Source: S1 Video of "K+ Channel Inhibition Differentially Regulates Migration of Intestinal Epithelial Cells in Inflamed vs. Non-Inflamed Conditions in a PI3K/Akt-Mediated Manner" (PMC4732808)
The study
The authors scratch confluent layers of intestinal epithelial cells with a micropipette tip, image the wounds, and test how potassium channel modulators, EGF and interferon-gamma pretreatment affect closure.

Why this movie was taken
It is part of the basic description of the scratch assay. The cells are IEC-18, a non-transformed line from newborn rat ileal crypts. No channel modulator, EGF or interferon-gamma is mentioned for this movie. No fluorescent marker is described; the image is greyscale transmitted light. One field was imaged every 15 min for 6 h at 200-fold magnification; a clock is printed at top right. The same sequence is repeated in sections A to E, with text cards. A: no cell markings. B: arrows at the wound margin, red for what the authors call filopodia, orange for pseudopodia. C, D and E: five cells each outlined in red, directly at the wound (C), close but not adjacent (D), and distant (E). The scale bar length is not given for the video; it is 100 µm in the matching figure.

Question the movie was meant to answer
What do cells at different distances from the wound do after scratching, in position and in shape?

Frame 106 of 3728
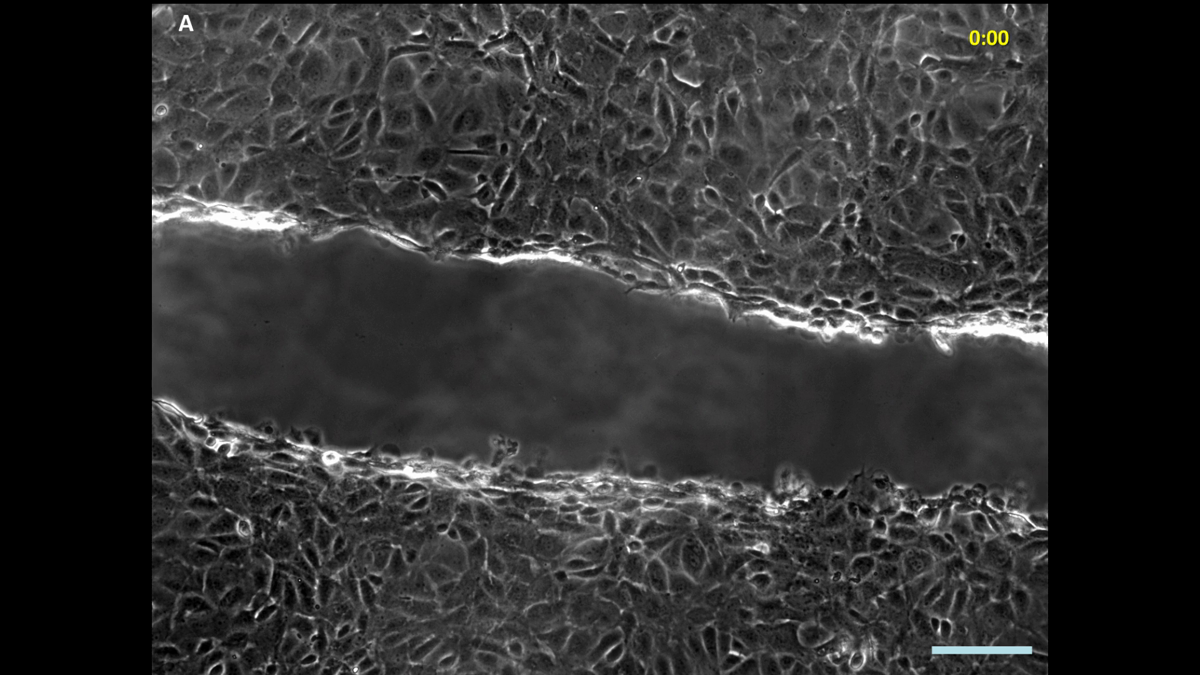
The system is an epithelial sheet of IEC-18 cells, a non-transformed line from rat ileal crypts, whose cells adhere to their neighbours and to the substrate. In the gut, such a sheet repairs small breaches by restitution: over hours, before division contributes much, surviving cells flatten, push actin-driven protrusions into the gap, grip the substrate and pull their neighbours along through cell-cell junctions. The movie asks how far back from the wound this response reaches, and whether cells change shape as well as position.

At 0:00 the sheet has been cut but repair is barely visible. The pipette tip has left a cell-free strip, roughly 150 to 200 µm wide if the bar is 100 µm. Long stretches of both margins are intensely phase-bright and lined by narrow cells stacked parallel to the cut, so the edge is probably thickened, by the tip pushing cells back, by recoil of a sheet under tension, or both; at both ends of the lower margin, however, cells stand steeply to the cut. Many rounded bodies and frayed clumps along the margins are probably damaged or partly detached cells, though one or two flattened tufts with pointed tips may belong to living cells. No broad lamella reaches far into the gap. Farther back, cells remain packed and confluent, varied in size and shape, with no obvious common orientation toward the wound; this is the baseline for later comparison.

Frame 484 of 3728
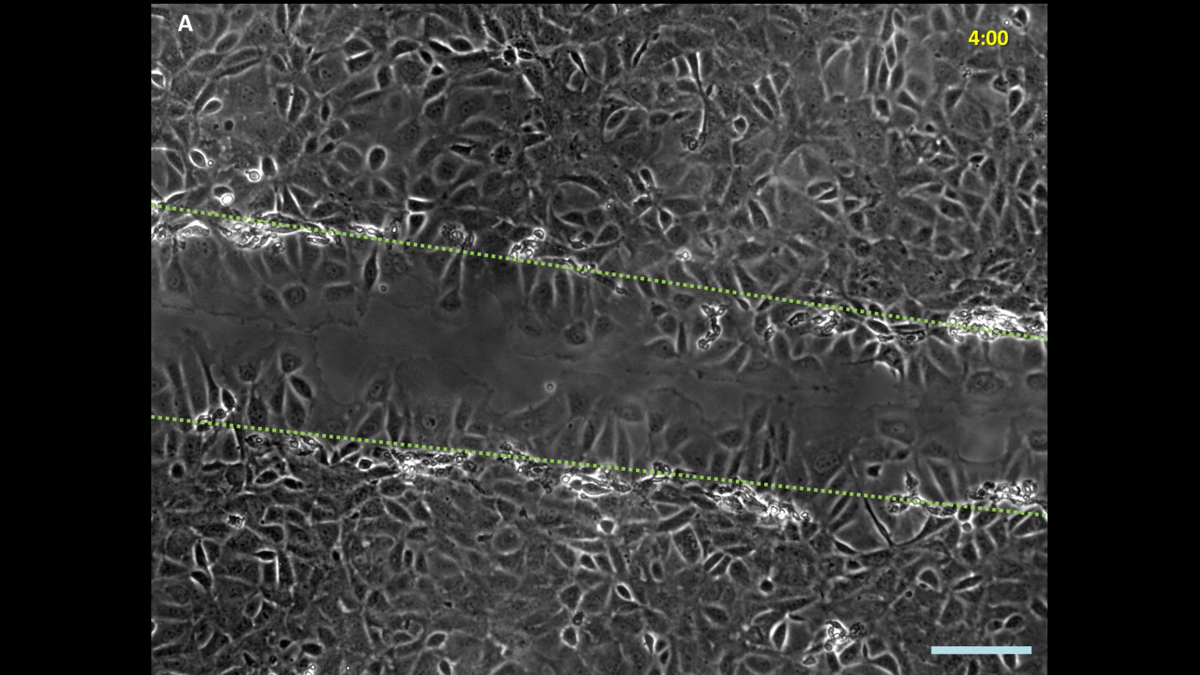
The cut sheet has begun restitution from both sides: margin cells first spread into the gap, then move their bodies after their leading edges. Small ragged protrusions appear by 0:15 and by about 1:00 have broadened into thin lamellae, probably driven by Rac- and Arp2/3-dependent actin growth gripping the substrate through new adhesions. The first nuclei cross the original margin (dotted lines) by about 1:30, and cell bodies follow in numbers from 2:30. By 4:00 leading edges have advanced up to roughly 100 µm if the bar is 100 µm, and nearly meet in places.

Cells behind these fronts now stretch toward the gap, replacing the narrow cells stacked parallel to the cut; probably leaders pull them through junctions while they also crawl. The lobed, uneven front favours crawling over contraction of a continuous actin purse-string. Bright clumps stay near the original margin as intact cells pass, supporting the idea that they are damaged cells. Distant cells remain packed without obvious common alignment, so shape change is strongest near the wound.

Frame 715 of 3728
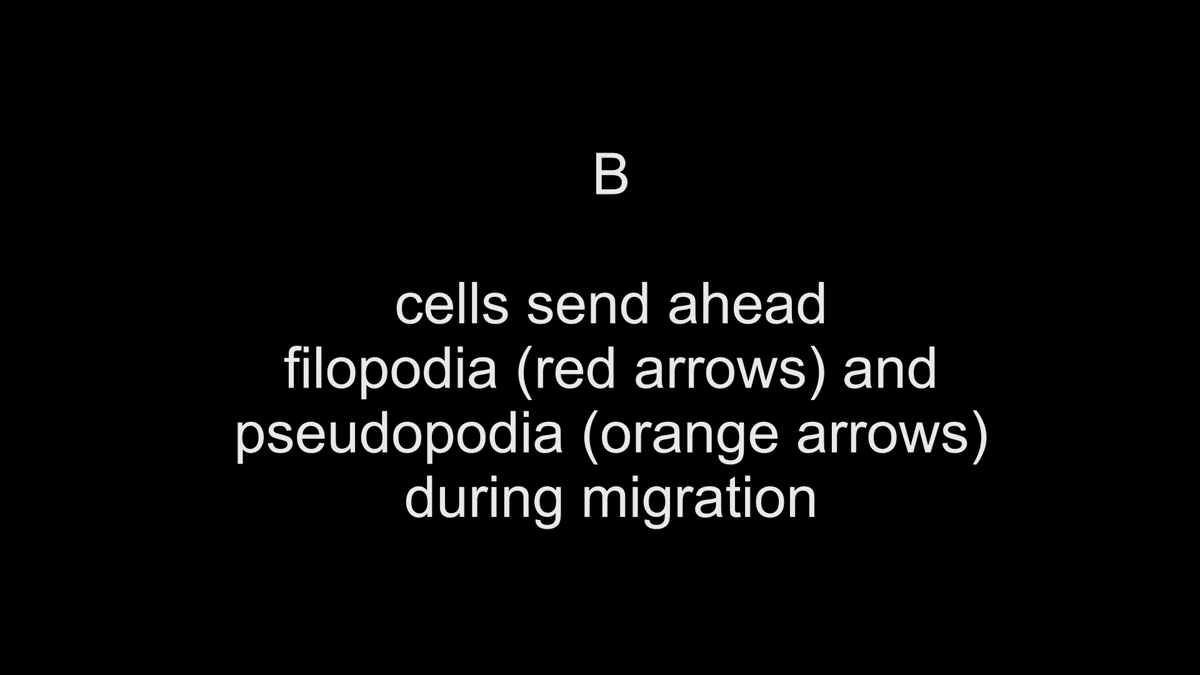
Restitution now brings the two fronts together. Between 4:00 and about 5:15 the opposing lamellae meet along much of the wound, and by 6:00 little clearly open substrate remains. Cell bodies keep entering after the fronts meet, so the former gap holds many nucleated cells, flatter and more widely spaced than those behind. Cover thus comes first from spreading, then from cell bodies moving in. In other epithelia, contact between fronts suppresses Rac-driven protrusion and lets cadherin junctions form; that probably happens here, but phase contrast cannot show whether the barrier is sealed.

Many cells inside the original margins still point across the wound. Distant cells shift and change shape without a common alignment, but on average both sheets creep toward the wound, by about 0.05 µm per minute 100 to 150 µm behind the margin. One cell in the lower sheet rounds up by 4:30 and stays a single, bright sphere to 6:00, so it is more likely detaching or dying than dividing. Such rounded cells are too few to explain the filling, which supports migration.

Section B will replay the sequence to show the protrusions the authors call filopodia and pseudopodia.

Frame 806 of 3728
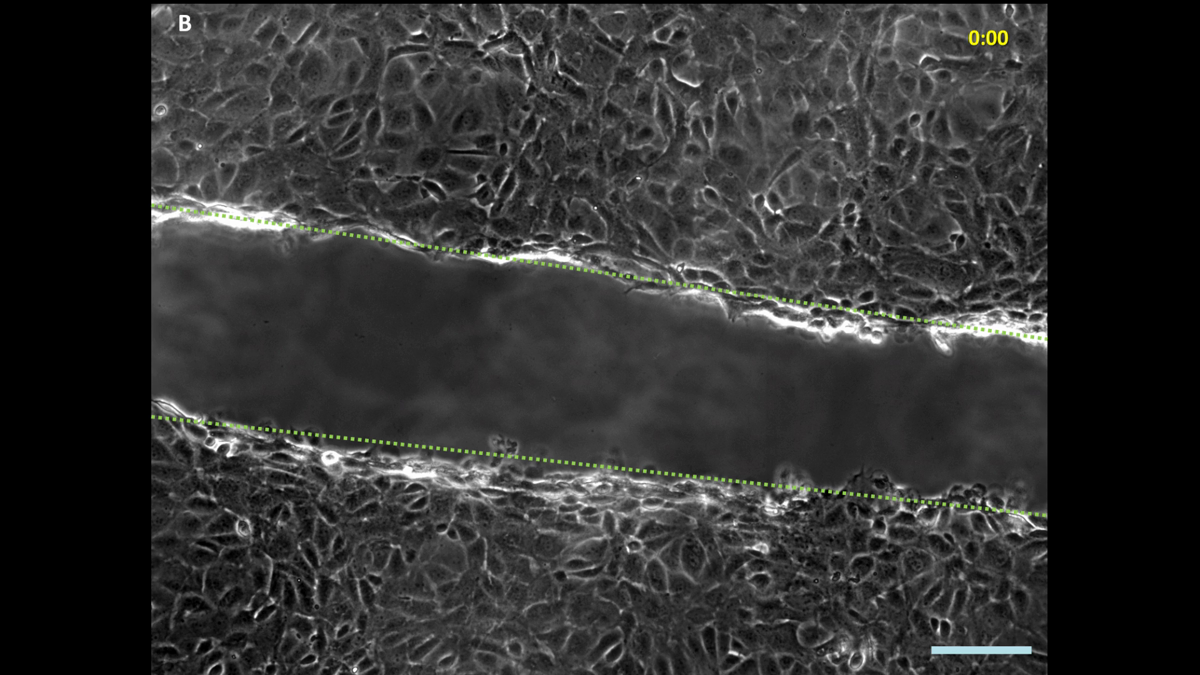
The sheet is back at the moment of injury, because section B replays the same wound from 0:00. The starting point matters for what B will show: most of the margin has sent nothing recognisable into the gap, so most broad or finger-like extensions that appear later must be made after wounding. There are exceptions. On the upper margin a process with short, dark fingers already projects, and on the lower margin a flat, granular tuft carries a dark spike; these probably belong to living cells displaced by the cut, whereas many of the other frayed tufts are probably torn or loosened cells.

In other migrating cells, filopodia are thin bundles of parallel actin, often promoted by Cdc42 and formins, which probe the substrate, while broader protrusions rely more on branched Arp2/3 actin and carry the edge forward. Phase contrast can separate them here only by shape. True filopodia are near or below what this magnification resolves, so some marked ones may be thicker spikes.

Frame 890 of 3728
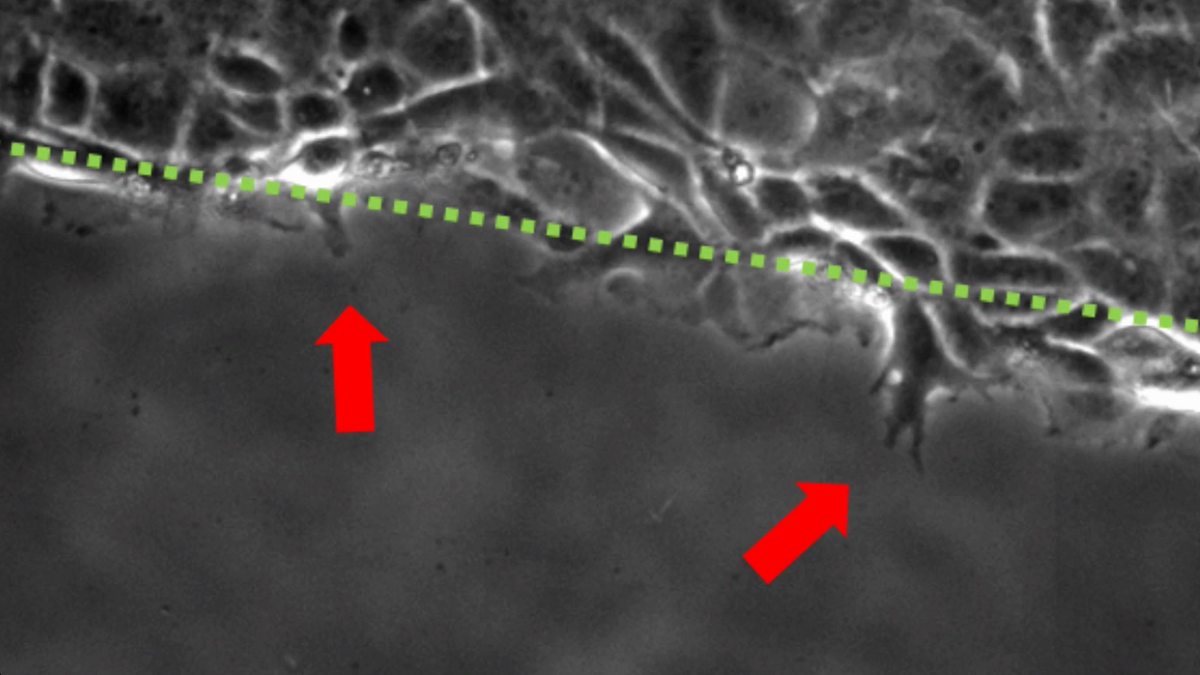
Within 15 min of injury, margin cells have begun reaching into the gap. That speed favours rapid remodelling of existing actin over new gene expression; in other epithelia, loss of neighbours, calcium influx and ATP-driven EGF receptor signalling can start it. Cells along the marked stretch are also flattening, because the phase-bright rim has thinned and ragged, thin lamellae now extend beyond the original margin.

The two red arrows mark what the authors call filopodia: a short spike and a larger process that ends in several fingers. If the bar is 100 µm, the larger trunk is roughly 10 µm or more wide, far thicker than a single filopodium; only its terminal fingers could be filopodial bundles. It lies where a fingered process already projected at 0:00, but it has lengthened and its fingers are now clearer, so it probably belongs to a living cell that was displaced by the cut and is now spreading, rather than to an arm made entirely after wounding.

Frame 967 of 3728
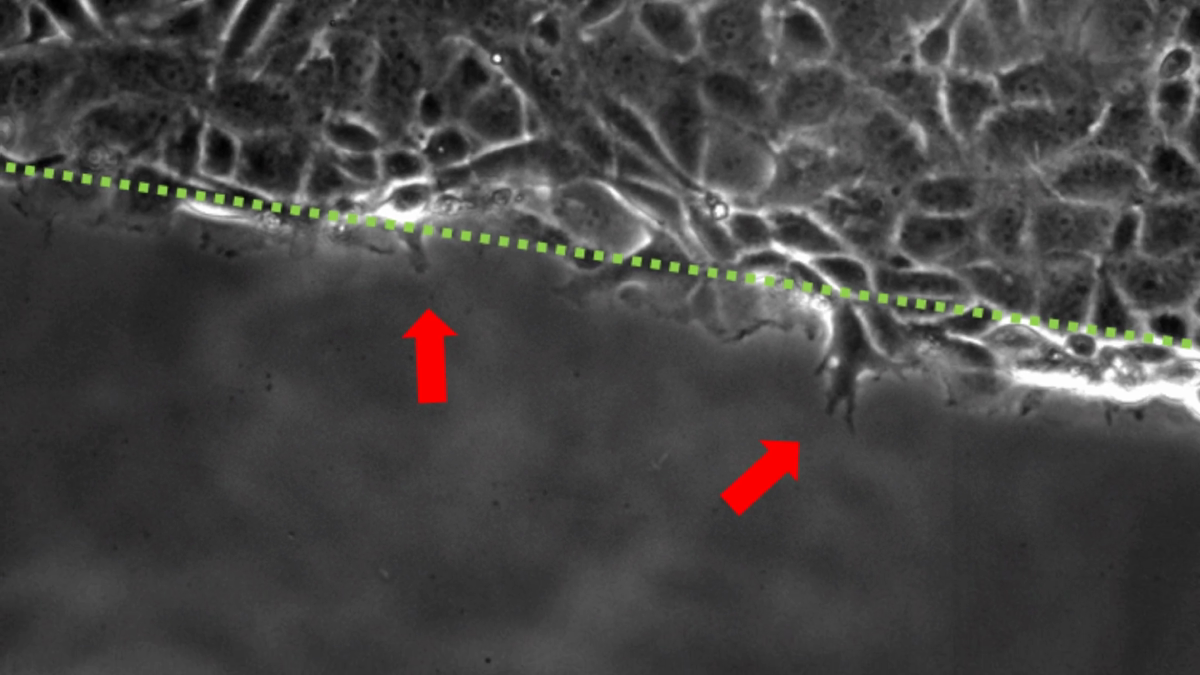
The cells have not moved on since the last note: the sheet is held at the same moment, about 15 min after wounding, and both marked processes keep their shape and their place among their neighbours while the view widens. Their lack of change therefore says nothing about how stable they are.

The wider stretch of margin shows that cells begin restitution unevenly. Around the marked processes, cells have thin, ragged fringes beyond the original edge. Farther along, past the many-fingered process, the rim is still thick and intensely phase-bright, with only small tufts beyond it, so the flattening I described is local. Cells there were probably more compressed or damaged by the tip and must respread or be bypassed before a lamella can advance. Such differences could help produce the lobed front seen later, although variation in leader-cell activity could do the same.

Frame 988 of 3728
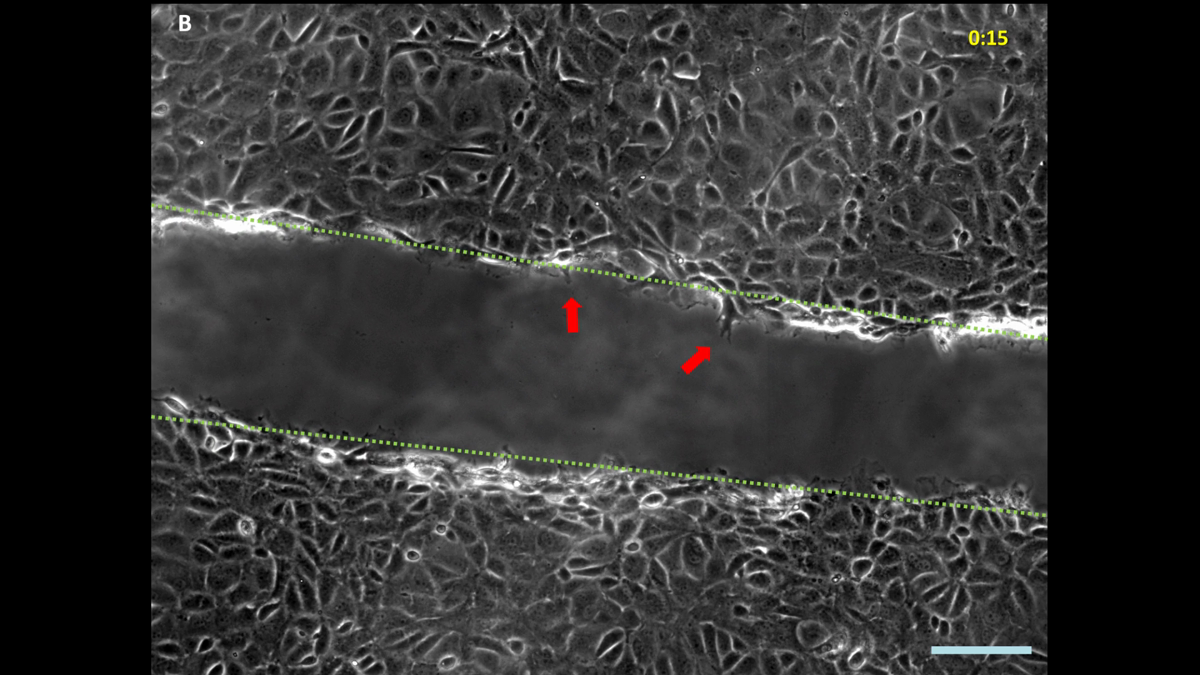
The cells are still at 0:15 and nothing has moved since the last note, but both sides of the wound can now be compared: the early response is not confined to the two marked processes. Along much of the opposite margin, cells also border the gap with a thin, ragged fringe, reaching roughly 20 to 30 µm past the dotted line in places if the bar is 100 µm. Much of that reach is not new, because toward both ends of this margin the cut edge already lay about 20 to 28 µm beyond the straight line at 0:00. Where the fringe has clearly grown, it has gained roughly 10 to 20 µm, or about 0.7 to 1.3 µm per minute, plausible for a lamella respreading before its cell body moves; along most of the margin the gain is only a few micrometres. Some fringe may still be membrane or matrix left by torn cells; only continued advance will tell.

Behind part of the lower margin, cells stand at a steep angle to the cut. They already did so at 0:00, so this probably reflects the original packing rather than pulling by leaders.

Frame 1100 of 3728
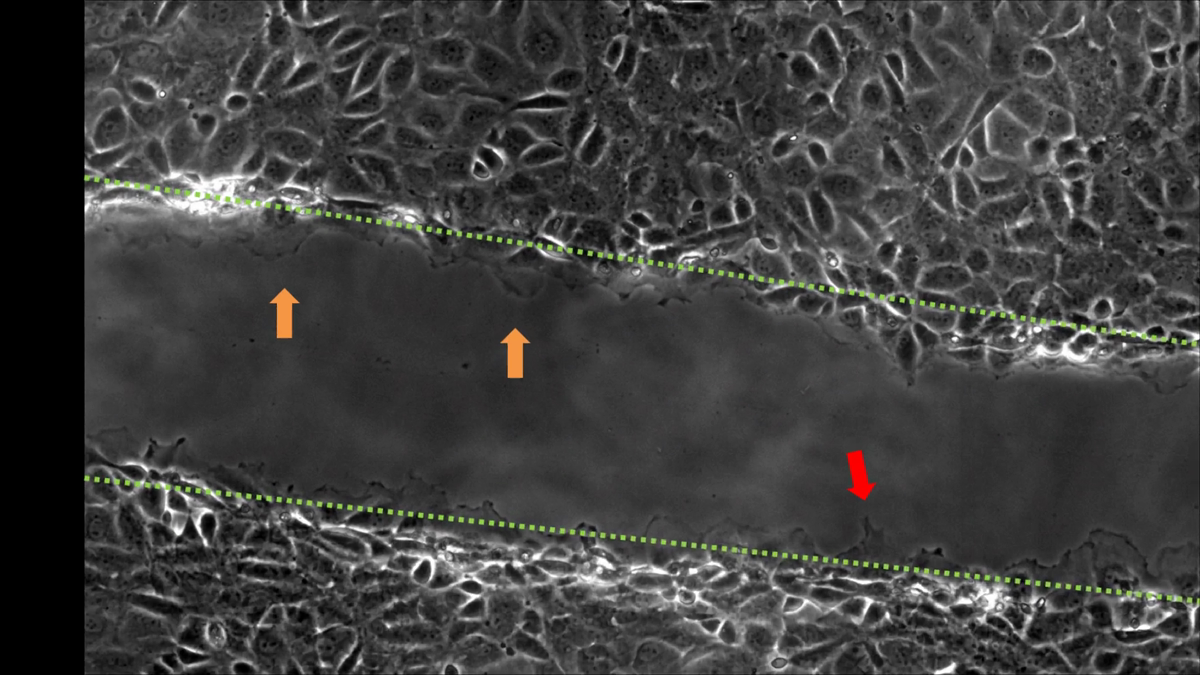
Over the first hour, margin cells build broad lamellae while most cell bodies stay near the original edge. The authors' pseudopodia are scalloped sheets, probably pushed out by branched actin. Their new filopodium is a narrow point rising from a thin fringe on the opposite margin, so one edge can carry both forms; at this resolution it may be a thicker spike.

The fringes also change outline and widen, so much of what I suspected might be torn membrane belongs to living cells. Growth is uneven, the most active stretches gaining about 20 µm in the hour. One domed lamella on the lower margin, part of which already projected at 0:00, gains about 10 µm by 0:15 and about 5 µm more by 0:30, then mainly broadens; a marked dome on the upper margin instead gains about 20 µm between 0:30 and 1:00. Each cell therefore seems to have its own burst, later limited by adhesion or by its neighbours, rather than the whole margin sharing one.

The many-fingered process becomes a kite-shaped cell body with a single tip by 0:30 and holds that form, supporting a displaced, respreading cell. Beside it, the thick rim thins to reveal individual cells and new lamellae, so compressed cells there were delayed rather than lost. Bright clumps on the opposite margin persist, probably debris.

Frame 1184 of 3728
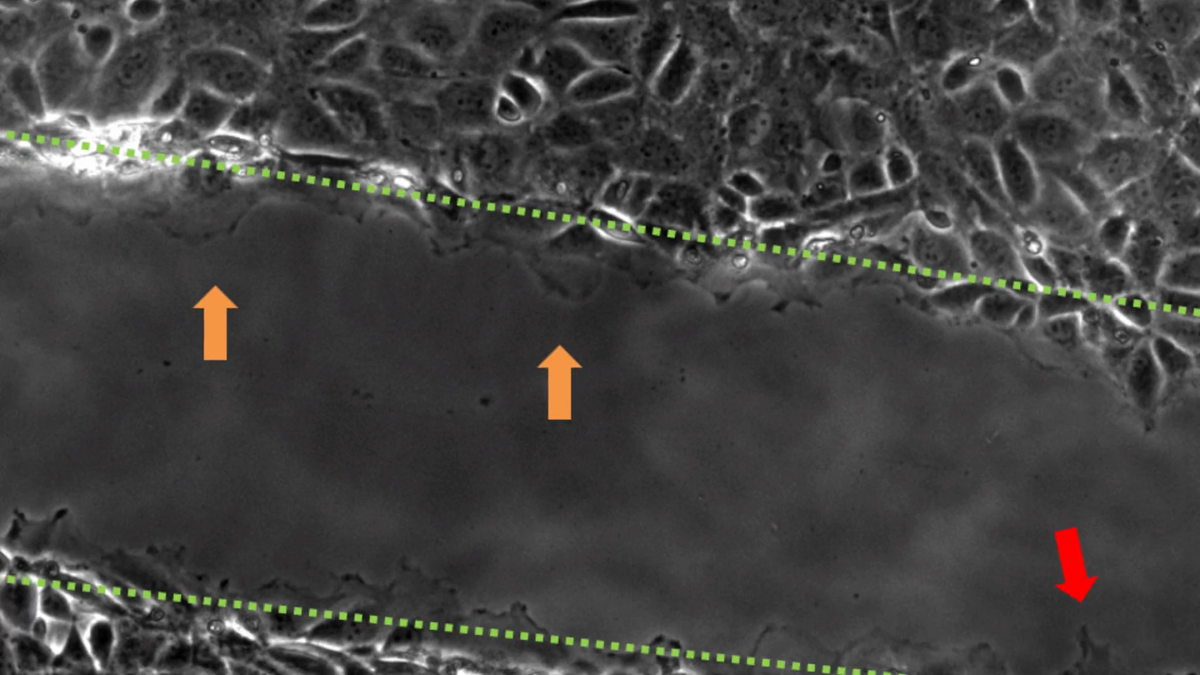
The cells have not advanced since the last note: the sheet is held at the same moment while the view closes in on two pseudopodia and widens again, so this interval says nothing about protrusion speed or stability.

The closer view does show how the margin cells are built. Each pseudopodium is a lamella so thin that its phase contrast barely differs from bare substrate, reaching roughly 30 µm past the original edge if the bar is 100 µm, while thicker, granular cytoplasm lies behind it near the dotted line. Dark, broken patches along parts of the rim mark locally thicker edge, probably small ruffles or folds where actin pushes membrane that is not firmly attached. Smoother stretches, including part of the second dome, may be better attached or less active. Thin fringe also links the two pseudopodia, so they are bulges of a nearly continuous spreading margin rather than isolated arms, consistent with neighbours advancing together.

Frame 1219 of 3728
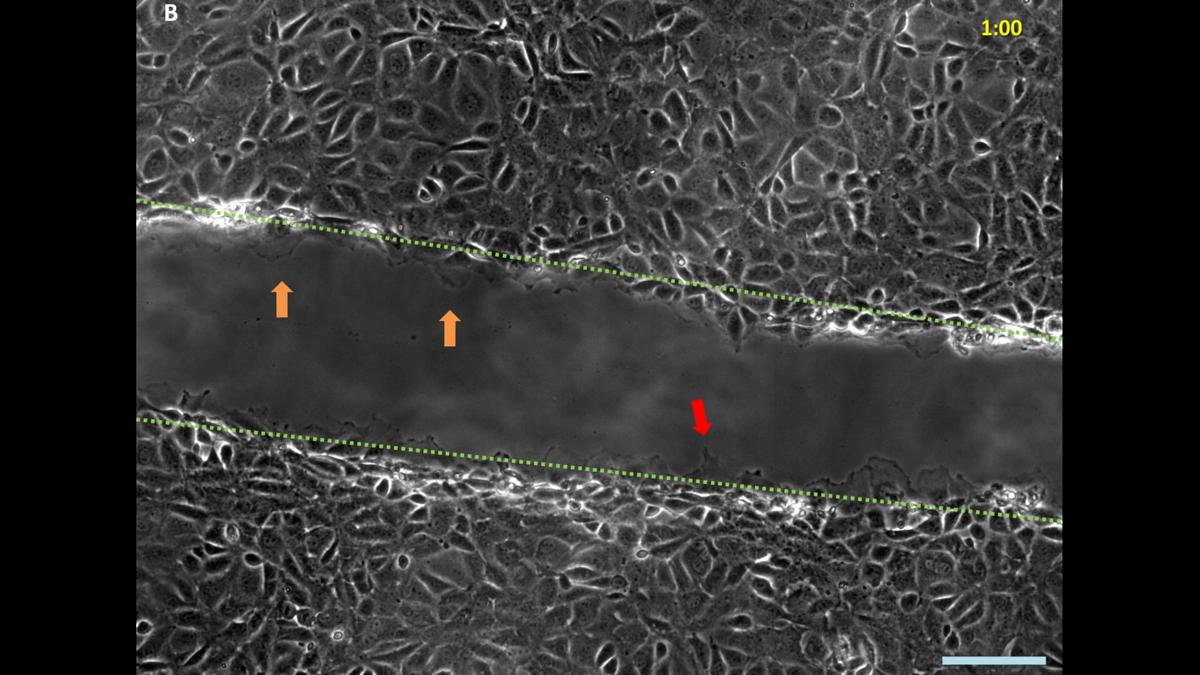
The cells have not advanced since the last note: the sheet is still held at 1:00 while the view widens to the whole field, so this interval adds no information about speed.

The full field does show how far the response has reached after one hour. Thin lamellae border much of both margins, the widest on the lower margin extending roughly 40 µm if the bar is 100 µm, yet most of the wound's width remains open and few cell bodies besides the kite-shaped cell have clearly crossed. Behind the lower margin, narrow cells still lie crowded along much of the cut, while cells farther back in both sheets show no common orientation toward the gap. Visible restitution is therefore still mostly a front-row activity. Pulling forces may already be passing through junctions to the rows behind, but if so they have not yet produced obvious stretching there.

